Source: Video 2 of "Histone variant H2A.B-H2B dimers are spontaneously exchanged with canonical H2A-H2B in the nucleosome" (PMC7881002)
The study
The authors reconstitute nucleosome core particles (NCPs) in vitro from recombinant human histones and a 146 base-pair α-satellite DNA, and compare particles containing canonical H2A with particles containing the variant H2A.B, to study their structural dynamics and histone exchange.

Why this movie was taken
It is the canonical H2A NCP, for comparison with the H2A.B NCP. There are no cells and no fluorescent marker: this is high-speed atomic force microscopy (tapping mode) in buffer at about 25 °C, on poly-L-lysine-coated mica. The image is surface topography, so brighter should mean higher. Particles about 6 nm high were chosen, and scratching by the scanning probe was used to disturb them. The file shows three representative particles, apparently one after another; the printed clock (0.0 s in the first frame, 7.6 s in the last) therefore probably restarts for each, but this is not stated. Imaging rate 2.5 frames per second (0.4 s per frame); many file frames are repeats. Scale bar 20 nm. Label: "H2A nucleosome".

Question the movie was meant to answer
What happens to the shape and parts of a canonical H2A nucleosome over time under the scanning probe?

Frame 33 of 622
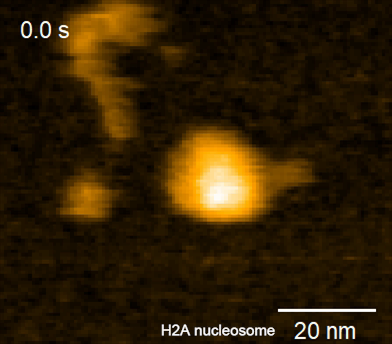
A nucleosome core particle sits intact, or nearly so, on the mica: 146 bp of DNA wound about 1.65 left-handed turns around a histone octamer. From other work, an (H3-H4)2 tetramer holds the central DNA, and two H2A-H2B dimers dock on either side and bind the flanking DNA. Many weak histone-DNA contacts lock the wrap, yet the DNA ends transiently peel off and rewrap, and loss of end contacts makes it easier for a dimer to leave. The scanning probe adds mechanical stress, testing how well canonical H2A keeps dimers, tetramer and DNA together.

Here the histones and DNA are still compacted into one tall particle, with its highest point off-centre, perhaps because the disc is tilted or the wrap is uneven. Its roughly 20 nm footprint exceeds the known 11 nm disc, largely as expected from tip broadening. A low, roughly 10 nm arm projects from one side, at the height of the nearby strand's straight leg; it is probably an unwrapped DNA end, about 30 bp if fully extended. The bent strand nearby is probably another DNA molecule. Its bend stands well above its straight leg, so a histone piece or overlapping DNA may sit there. The small separate mound could be a histone subcomplex or a DNA fragment; topography alone cannot identify either. Nothing yet shows that they came from this particle.

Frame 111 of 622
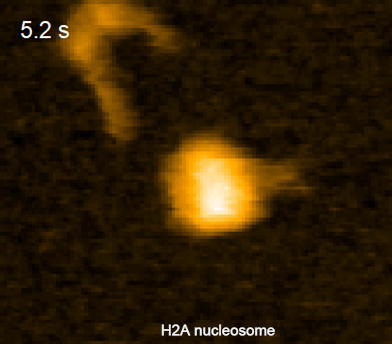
The canonical H2A nucleosome holds together through 5.2 s of scanning: its tall core neither splits nor shrinks, so the octamer probably remains largely bound to its DNA, though topography cannot exclude a subtle loosening. The highest area spreads and contracts from scan to scan without a lasting trend, which could reflect rocking of the disc, small shifts in the wrap or changing probe contact. The arm also swings and varies slightly in length, but does not grow steadily. If it is a DNA end, the histone contacts further in are stopping this opening from spreading toward the dyad, the centre of the wrap.

The small mound breaks into streaks and leaves its site by about 2 s, as expected for a weakly adsorbed molecule moving during a scan, while the core remains intact. The bent strand stays anchored with mobile ends; its roughly 45 nm contour approaches the 50 nm expected for 146 bp, so it is probably a separate DNA molecule. It is not necessarily bare: its bend stays about 1.6 times as tall as its straight leg in every scan, as a bound histone piece would make it, although DNA lying across itself could do the same.

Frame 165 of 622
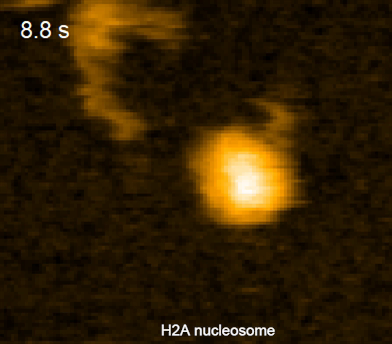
The canonical H2A nucleosome still holds together, but its surface attachment and exposed arm become more mobile. The core slides roughly 6 nm away from the nearby strand, which largely keeps its place, so this is not simply stage drift; weak binding to poly-lysine probably lets thermal motion or probe pushes shift the particle. Its outline tapers at 8.0 s, then rounds again by 8.8 s without losing height or area, suggesting rocking or reversible deformation rather than dimer loss.

The arm swings beside the core, breaks into streaks at 7.6–8.0 s as it moves faster than the scan, and by 8.8 s appears as a hook at a neighbouring edge. Core rotation or a newly freed end could explain the change. The hook is sharp for short duplex DNA, so motion during the scan may exaggerate it. Its path looks slightly longer, perhaps from a few more broken end contacts, but one scan cannot establish further unwrapping.

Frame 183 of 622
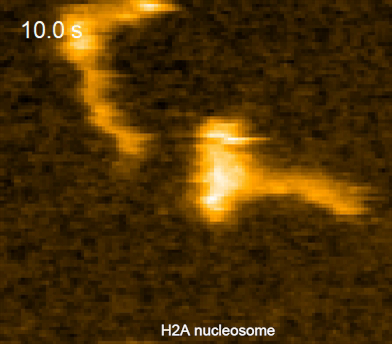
The canonical H2A nucleosome has now lost its compact fold, and the loss is abrupt rather than a steady peeling. Through 9.6 s the core stays tall and rounded, while its arm breaks into streaks beside it, as expected for a DNA end moving during the scan. One 0.4 s scan later, a continuous arm of roughly 20–25 nm extends from that side, equivalent to about 60–70 bp if it is a single stretched duplex. Unwrapping this far would reach close to the dyad and release the DNA from at least one H2A-H2B dimer.

The remaining body is narrow and elongated. It probably lies much lower, since the free DNA looks brighter only because the height display seems to have rescaled. This fits loss of one or both dimers, leaving a hexasome- or tetrasome-like complex, although more histone loss is possible. No released piece is visible; dimers could have entered solution or been swept away. Probe force may have triggered the failure, perhaps after end contacts loosened.

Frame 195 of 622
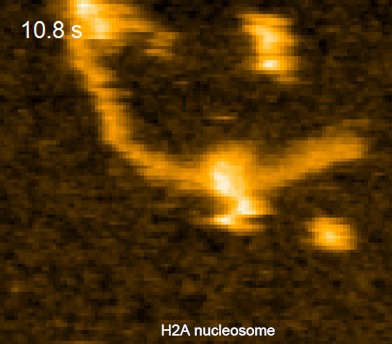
The opened H2A nucleosome is now coming apart into pieces, probably by shedding histones. At 10.4 s a compact mound sits just beyond the lobe that the body had at 10.0 s, which suggests that this lobe broke away. By 10.8 s two mounds lie apart from a smaller, irregular body whose streaked tail may be another part working loose. H2A-H2B dimers are likely candidates, since their hold weakens once flanking DNA unwraps, but H3-H4 or mixed subcomplexes would look similar. This revises the previous note: the 10.0 s body probably still held histones that had not yet been lost.

The long arm persists but swings to a new angle. Across the body, a second DNA segment of roughly 14 nm now bridges to the neighbouring strand. It could be the particle's other end unwrapping, or the neighbouring DNA moving in and binding exposed basic histone surfaces; overlapping DNA hides which.

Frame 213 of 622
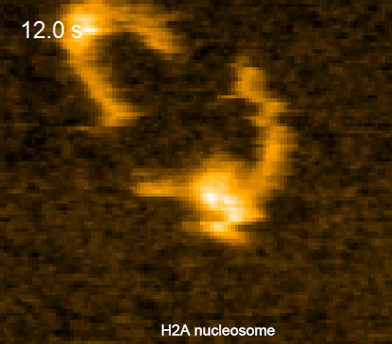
The opened H2A particle now behaves as a smaller histone-DNA complex with two free DNA arms, after the detached pieces leave. Both loose mounds are gone by 11.2 s, probably released into solution or swept away by the probe, and nothing visibly rebinds. The DNA bridge also parts by then, and the neighbouring strand keeps its bend and its end. A short stub remains on the body, flickers as streaks at 11.6 s, and becomes a straight arm at 12.0 s. This favours the bridge having been the particle's own second DNA end touching its neighbour, rather than captured foreign DNA.

The long arm swings and curves sharply without clearly lengthening, so its base probably remains held by histones, plausibly an (H3-H4)2 tetramer near the dyad, with or without other histones. The lower lobe, which seemed about to detach, stays joined, though it is streaked again at 12.0 s, suggesting a loosely held part. Two-sided unwrapping fits tetrasome-like DNA, but topography cannot identify which histones remain.

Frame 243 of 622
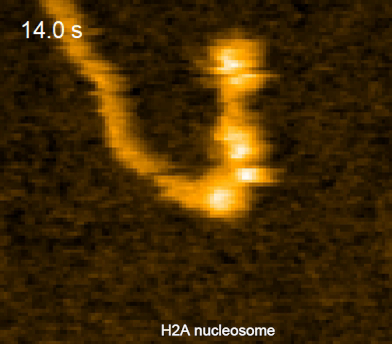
The remaining histone-DNA complex now breaks up a second time, but its pieces appear to stay on the DNA. Through 13.6 s the body holds together while its long arm flexes, so this partly unwrapped state survives several scans. Then, within one 0.4 s scan, the body shrinks to a small mound at the base, and taller spots appear along the arm, including one near its free end.

The simplest reading is that the residual histones split into subcomplexes, which the probe or diffusion spread along the DNA, where their basic surfaces can still grip the phosphate backbone. Some spots could instead be folded or crossing DNA.

A second histone source may lie close by. The tall spot on the neighbouring strand's bend is still there at 12.4 s, but by 12.8 s the whole bend is as low as plain DNA, so the strand has probably lost a bound histone piece. In that same scan streaks lie beside the strand and a compact mound appears elsewhere in the field, gone again by 13.2 s. This could be the lost piece, which might then have reached the opened particle's arm, but its path is not recorded.

Meanwhile, the neighbouring strand's end swings closer, reaches the short arm by 13.6 s and looks continuous with it at 14.0 s. The two probably only touch or overlap, or the strand binds exposed histones; nothing here would join DNA ends covalently.

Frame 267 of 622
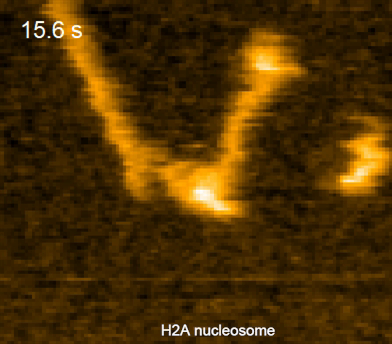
The residual complex keeps losing material, leaving mostly bare DNA with one mound at the base and another on the long arm. At 14.4 s a compact piece lies beside the base while fewer tall spots remain on the arm. It is probably a histone subcomplex that let go of the DNA, so the earlier idea that the pieces stayed on the DNA held only briefly. It moves away over the following scans without visibly rebinding, and its distortion by 15.6 s suggests weak adsorption and probe pushing.

The arm's mound shifts from mid-arm at 14.4 s to the tip at 14.8 s, inward at 15.2 s and back to the tip by 15.6 s. Histones sliding or hopping along the DNA could do this, as could a flexible DNA end folding back. The base mound persists, so some histones probably still grip there.

The neighbouring strand's end emerges as a fork at 15.2 s and the junction thins by 15.6 s, supporting contact between two DNAs rather than joining.

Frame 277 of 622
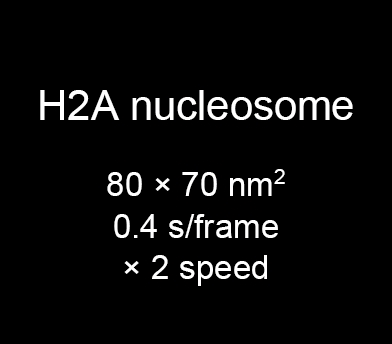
The first canonical H2A nucleosome ends as an opened histone-DNA complex that has not refolded in the 6 s since it lost its compact shape. In its last scan, at 16.0 s, tall mounds remain at the base and the tip of the long arm, while the DNA between them bends. The tip mound is rounder than at 15.6 s, fitting a histone subcomplex held there, though a folded DNA end remains possible. The detached piece stays apart.

The neighbouring strand's forked end disappears, and its DNA now runs smoothly into the base mound. The previous note gave the thinning junction too much weight: the contact has re-formed, probably by DNA overlap or by the strand gripping exposed basic histones, and topography cannot exclude a more stable association.

The record then stops at a title card for the next canonical H2A clip (80 × 70 nm, 0.4 s per scan, played at double speed), so this particle's later fate is unknown.

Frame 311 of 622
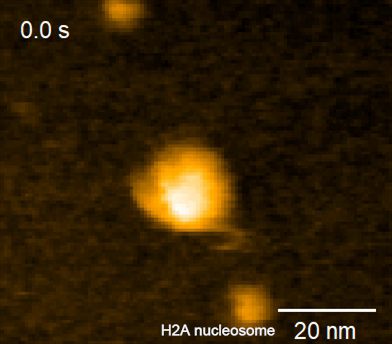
A second canonical H2A nucleosome starts compact, so this clip tests again whether the octamer and its DNA stay together under the probe. The clock resets to 0.0 s, so nothing here continues the first particle's breakup. Histones and DNA form one tall body about 20 nm across, again widened by the tip, with its peak off-centre as in the first particle; a tilted disc or an uneven wrap could explain this.

A faint, streaked tail reaches roughly 5–8 nm from one edge. It is probably a DNA end that has come off the outermost histone contacts, about 15–25 bp if stretched, moving while it is scanned. A low shoulder on the opposite side could be the other end or part of the disc.

No long free strand lies nearby. Two separate mounds, each about 8 nm wide, could be histone subcomplexes, compact DNA or surface material, and nothing yet shows that either came from this nucleosome.

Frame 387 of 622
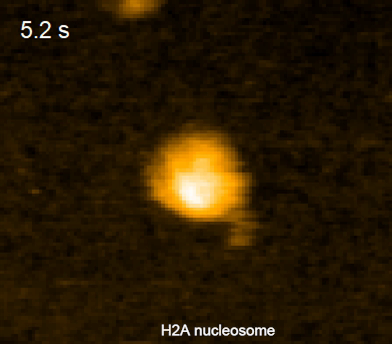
The second canonical H2A nucleosome stays wrapped for 5.2 s while one probable DNA end keeps fluctuating. The core keeps its size, height and off-centre peak, so the octamer and most of the wrap probably remain together. Its roughly 3 nm shift is matched by the mound at the field edge, which points mostly to drift rather than sliding.

The tail swings, reaches about 9 nm as streaks at 2.4 s, is short again by 4.0 s and stands out once more at 5.2 s. Rewrapping of a few outer contacts, or simple bending against the disc, could explain this; either way, opening does not advance inward. The opposite shoulder looks less distinct by 5.2 s, perhaps from slight rocking.

The mound beyond the tail leaves between 2.4 and 2.8 s, when material first shows at the field edge; a streaked object lies nearby at 3.2 s and is gone by 3.6 s. They may be the same weakly adsorbed molecule, but nothing visibly leaves the core.

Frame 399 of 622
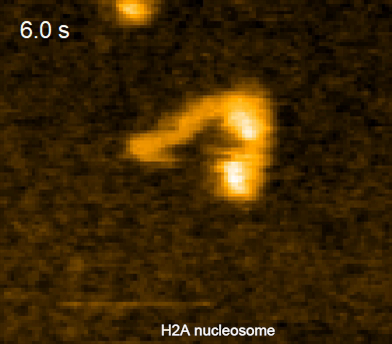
The second canonical H2A nucleosome now unfolds abruptly, between one scan and the next. At 5.6 s its core is still tall and compact, but streaks appear just beyond the edge opposite the tail. They could be the second DNA end springing loose, or an unrelated mobile molecule. By 6.0 s the core is gone, leaving a hooked strand with two mounds roughly 12 nm apart. The whole path measures about 45 nm, near the 50 nm expected for 146 bp, so most of the wrap has probably been lost.

The mounds are probably histone subcomplexes still gripping the DNA, perhaps a tetramer-containing piece and a dimer, though folded DNA could add height. The background and edge mound look brighter, suggesting a rescaled display and mounds lower than the former core; some histones may have left unseen. As in the first particle, a seemingly stable wrap failed suddenly, fitting cooperative loss of contacts, possibly triggered by the probe.

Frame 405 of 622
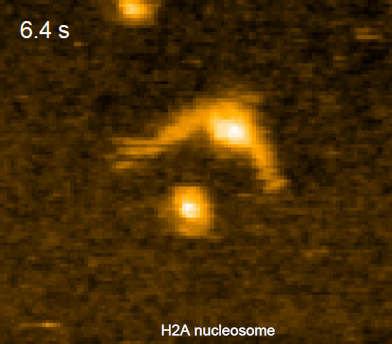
The opened H2A nucleosome now releases one of its two pieces from the DNA. The mound that sat at the curled DNA end at 6.0 s lies by itself at 6.4 s, about 11 nm from its previous position. The mound at the field edge stays put, so this is real movement, not drift. The freed DNA end swings outward, and the strand still measures roughly 45 nm, leaving little DNA to account for the detached piece. That makes folded DNA less likely and favours a histone subcomplex, plausibly an H2A-H2B dimer, which loses its main hold once the flanking DNA unwraps. Its identity remains a guess.

The other mound stays in the bend, with a DNA arm on either side and somewhat off the middle of the strand. A residual complex containing H3-H4, near the dyad or shifted along the DNA, would fit. The longer arm's end splits into streaks, showing that it is loosely attached and moving during the scan.

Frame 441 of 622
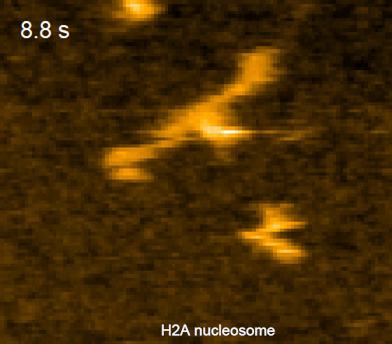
The residual complex holds for about 2 s, then loosens within one scan. Through 8.4 s the mound stays tall in the DNA bend while both arms flex and fray, so the remaining histones, plausibly H3-H4-containing, still clamp the strand. By 8.8 s the shorter arm has swung to the opposite side of the long arm's line, leaving the strand almost straight, and the tall mound is reduced to a low patch with a streak running away from the DNA. The histones have probably lost much of their grip and are moving, or being dragged by the probe, during the scan. Short duplex DNA is stiff, so its straightening supports the view that histones were holding the bend. The broadened end of the swung arm could be curled DNA or a relocated histone piece.

The detached piece moves roughly 7–20 nm between scans, its outline often broken by motion, and never visibly rebinds, consistent with weak adsorption to the surface.

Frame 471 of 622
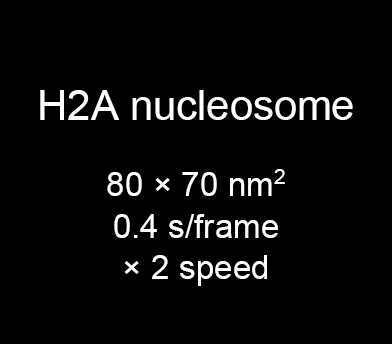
The second canonical H2A nucleosome finishes disassembling, leaving a nearly bare DNA strand. The residual histones had not let go for good at 8.8 s: by 9.2 s a tall mound sits at the long arm's end, with only about 25 nm of strand outside it. They probably slid or hopped along the DNA and briefly gathered it up, although a coiled DNA end could add height. At 9.6 s the strand again spans roughly 45 nm, with a smaller tall spot at that end, so the compaction was short-lived.

By 10.0 s a tall mound lies just off the strand and a second piece sits farther away. This is probably the last large histone subcomplex, plausibly containing H3-H4, leaving beside the piece released earlier. At 10.4 s the strand is low along its length and only slightly higher at its hooked end, and only one tall mound remains, well away from it; which piece it is cannot be told. The other has left view, or could be the low patch beside the hooked end, whose extra height may come from curled DNA or a little bound histone. The clip ends here, and a card introduces a third H2A particle.

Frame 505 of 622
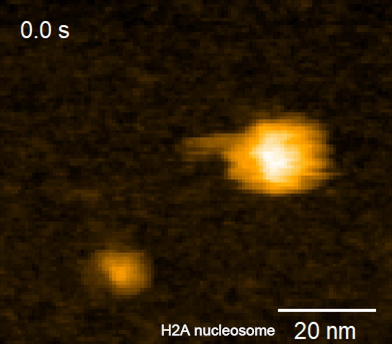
A third canonical H2A nucleosome starts compact, with its clock back at 0.0 s, so it gives another independent test of how the wrap fails. Histones and DNA again form one tall body, about 21 by 16 nm after tip broadening, so most of the DNA is probably still wound around the octamer.

A low arm reaches about 10–12 nm from one edge and frays into streaks at its end. It is probably a DNA end off its outer histone contacts, about 30–35 bp if stretched, and mobile during the scan. That would already loosen DNA over one H2A-H2B dimer while leaving the contacts nearer the dyad closed. A thin streak at the opposite edge could be the other end briefly opening, or a momentary probe disturbance.

The lower mound, about 40 nm away, could be a histone subcomplex, compact DNA or surface material. Nothing yet links it to this particle, and no long free strand is visible.

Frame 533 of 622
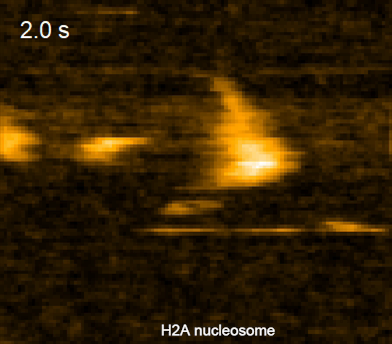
The third canonical H2A nucleosome loosens, then opens, and this time an intermediate is caught. Through 0.8 s the core stays tall and its probable DNA arm only flickers. By 1.2 s the core has slid about 5 nm toward that arm while the lower mound barely moves, so its hold on the surface is weakening. At 1.6 s only a small peak remains near one edge, beside a broad lower region. This could be DNA and a dimer loosening on one side of the octamer, or the disc tilting.

By 2.0 s a tapering arm of about 14 nm leaves a narrower body in a new direction, and the former arm is gone. Loss of several DNA contacts, possibly with a dimer, fits best; a brighter background suggests a rescaled display and a lower body. Histones probably still hold much of the DNA.

The nearby pieces and streaks need not be released histones: mobile material entered by 1.2 s, and the lower mound moved before leaving its site.

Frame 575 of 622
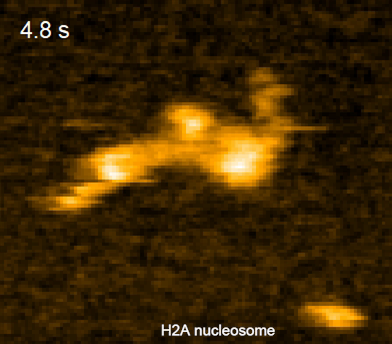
The third canonical H2A nucleosome opens almost fully, then a histone piece lets go of the DNA and touches it again. By 2.4 s a curved strand joins the main body to taller material at its far end. With the body's other arm, the whole path runs for about 50 nm or slightly more after tip broadening, so little of the 146 bp can still be wrapped; the suggestion that histones still held much DNA at 2.0 s now holds for 0.4 s at most.

A compact mound sits at the long arm's end at 2.8–3.2 s, then lies apart from it at 3.6 s while the arm persists, favouring a histone subcomplex, perhaps an H2A-H2B dimer, over coiled DNA. It is then about 18 nm from the main body. One scan later, at 4.0 s, a similar mound already touches the body, and it stays within about 10–13 nm of it through 4.8 s. This could be recapture through histone-DNA attraction, though another piece arriving by chance could look alike. On other nucleosomes, a released dimer was occasionally seen to touch the surface and then reattach to a DNA arm (PMC10823521).

The long arm is short and streaked at 4.0 s, stretches out again by 4.4 s, and at 4.8 s has swung to meet another mound, perhaps the edge piece now missing from its site. The main body, plausibly H3-H4-containing, still grips the DNA, but no compact wrap re-forms.

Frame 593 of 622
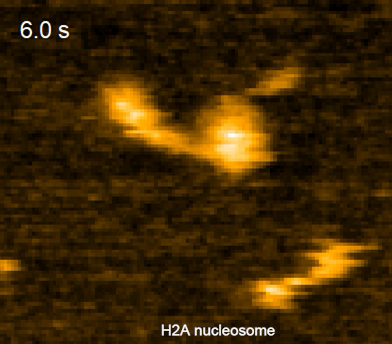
The third canonical H2A complex keeps a histone piece close to its main body, then the piece probably moves to the far end of the DNA, and no wrap is rebuilt. At 5.2 s a mound sits on the long arm about 11 nm from the main body, with thin DNA continuing beyond it. By 5.6 s it is about 10 nm away and merges with the body's edge. The DNA has not been taken up, however: its whole path stays close to 48 nm at 5.2, 5.6 and 6.0 s. At 6.0 s no mound lies beside the body, and tall material sits at the arm's far end, about 20 nm away.

The simplest reading is that a recaptured histone subcomplex, close to the body since 4.0 s, slides or hops outward along the DNA, held by charge attraction rather than the ordered contacts of a nucleosome. DNA coiling at the arm's end, or a swap of pieces between scans, remains possible. The other arm persists, with an apparent gap at 6.0 s that probably reflects motion during the scan.

The mound that met the long arm at 4.8 s is no longer there at 5.2 s, when a piece reappears at the field edge, favouring brief contact. The elongated material arriving nearby is unlinked to this particle.

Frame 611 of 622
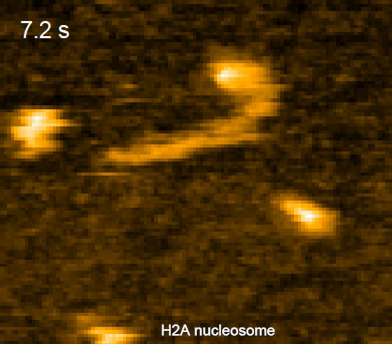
The third canonical H2A complex now loses its central clamp and probably one of its histone pieces. At 6.4 s the main body still holds the DNA bend, with the other arm continuous again, while the long arm's end breaks into streaks as it moves. By 6.8 s the DNA runs as a smooth, roughly 50 nm path, essentially the full 146 bp. The body is now a smaller mound beside it, so the residual histones, plausibly containing H3-H4, have loosened much of their grip; another mound sits at the long arm's end.

At 7.2 s that end is bare, and a mound lies about 15 nm away, probably the same histone subcomplex released. The strand keeps most of its length, which weakens DNA coiling as the explanation for the arm's tall end. The remaining mound now sits at the opposite, hooked end. The histones may have slid there, or the DNA end may have curled back to them; an exchange with nearby mobile pieces cannot be excluded.

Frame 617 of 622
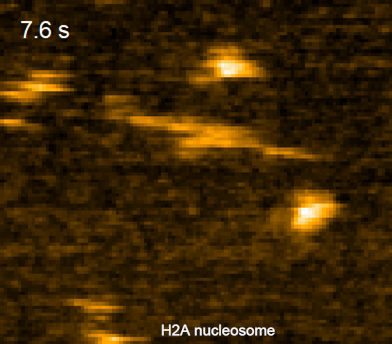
The third canonical H2A nucleosome ends with its DNA apparently stripped of its last large histone mound. By 7.6 s the strand has swung into a nearly straight line of about 47 nm, close to the full 146 bp. The mound that sat at its hooked end stays almost where it was, now roughly 15 nm from the DNA. With so little DNA left to account for the mound, it is probably a histone subcomplex, plausibly containing H3-H4, so a curled DNA end was at most a small part of it. The slight low widening mid-strand could be DNA moving during the scan or a little bound histone.

The piece probably released by 7.2 s breaks into streaks near the field edge, as expected for a weakly held, mobile molecule.

In all three particles the wrap failed within about a second, in one scan for the first two and over a few scans here, and histones probably left in steps. Pieces sometimes touched DNA again, but no compact nucleosome re-formed. Probe force probably contributed, so these times are not spontaneous lifetimes.

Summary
A nucleosome stays compact because many weak histone-DNA contacts hold 146 bp around an (H3-H4)2 tetramer flanked by two H2A-H2B dimers. All three canonical H2A particles began as one tall core with a probable DNA end moving at its edge.

The first stayed compact through 9.6 s, opened by 10.0 s, shed pieces by 10.8 s, and carried two DNA arms by 12.0 s. Its residual complex broke up again by 14.0 s, but mounds remained on the DNA at 16.0 s. A neighbouring DNA lost a tall spot, probably a histone piece, by 12.8 s. The second particle was compact at 5.6 s and an open strand with two mounds at 6.0 s. One mound detached by 6.4 s, and the strand was nearly bare by 10.4 s. The third loosened by 1.6 s and opened almost fully by 2.4 s. Its probable histone pieces left and touched the DNA again until the strand was nearly bare at 7.6 s.

None re-formed a compact core. Stepwise loss of histone subcomplexes from quickly opened DNA fits best.

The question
The movie answers clearly for shape and partly for parts. Under the probe, a compact canonical H2A nucleosome abruptly becomes an extended DNA strand carrying compact mounds, which then separate from it, almost completely in two of three particles. The contrast is plain between frames 33 and 213 (first particle), 387 and 399–471 (second), and 505 and 617 (third). The height display rescales in each scan, but against neighbouring objects the tallest part fell to roughly 60% of the core's height at opening in the first two particles.

The mounds are probably histone subcomplexes, because the strands keep close to full 146 bp length after mounds detach, but height alone cannot tell H2A-H2B from H3-H4. The authors' description of this video reads the released pieces as H2A-H2B dimers. In their H2A.B movie, the first particle opened by 4.4 s yet stayed one connected chain of lobes through 24.4 s, with no separate piece in view. The canonical particles showed a detached piece within about 0.4–1.6 s of opening. This points to weaker retention of released parts by canonical H2A, but neighbours crowd the other two H2A.B particles, so the comparison rests on few cases. The movie also cannot separate probe-driven from spontaneous opening.

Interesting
1. The probable DNA end fluctuated for seconds in the first two particles without opening advancing, then the core failed within one 0.4 s scan; the third showed a brief intermediate. This could mean an inner barrier whose loss is cooperative. The abruptness is fairly certain, the mechanism is not. Faster scans at several tapping forces, with many particles, would test it.

2. A residual complex held the DNA in two arms for about 2–3 s in the first two particles, and in the second the DNA straightened when the mound weakened. A tetrasome-like clamp is plausible, with moderate confidence. In high-speed AFM on other DNA, nucleosomes lost dimers stepwise and tetrasomes outlasted them and diffused along the DNA (PMC10823521). Imaging reconstituted H3-H4 tetrasomes and hexasomes, or single-histone tags visible by AFM, would help identify the complex here.

3. In the third particle, a mound touched the DNA again by 4.0 s, stayed beside the main body to 5.6 s, and apparently moved to the arm's end by 6.0 s while the DNA kept its length. This could be nonspecific recapture and sliding, but confidence is low because similar pieces may have swapped between scans. Occasional reattachment of a released dimer to a DNA arm has been reported (PMC10823521). Changing salt, adding a histone chaperone such as Nap1, or tagging histones would test it.

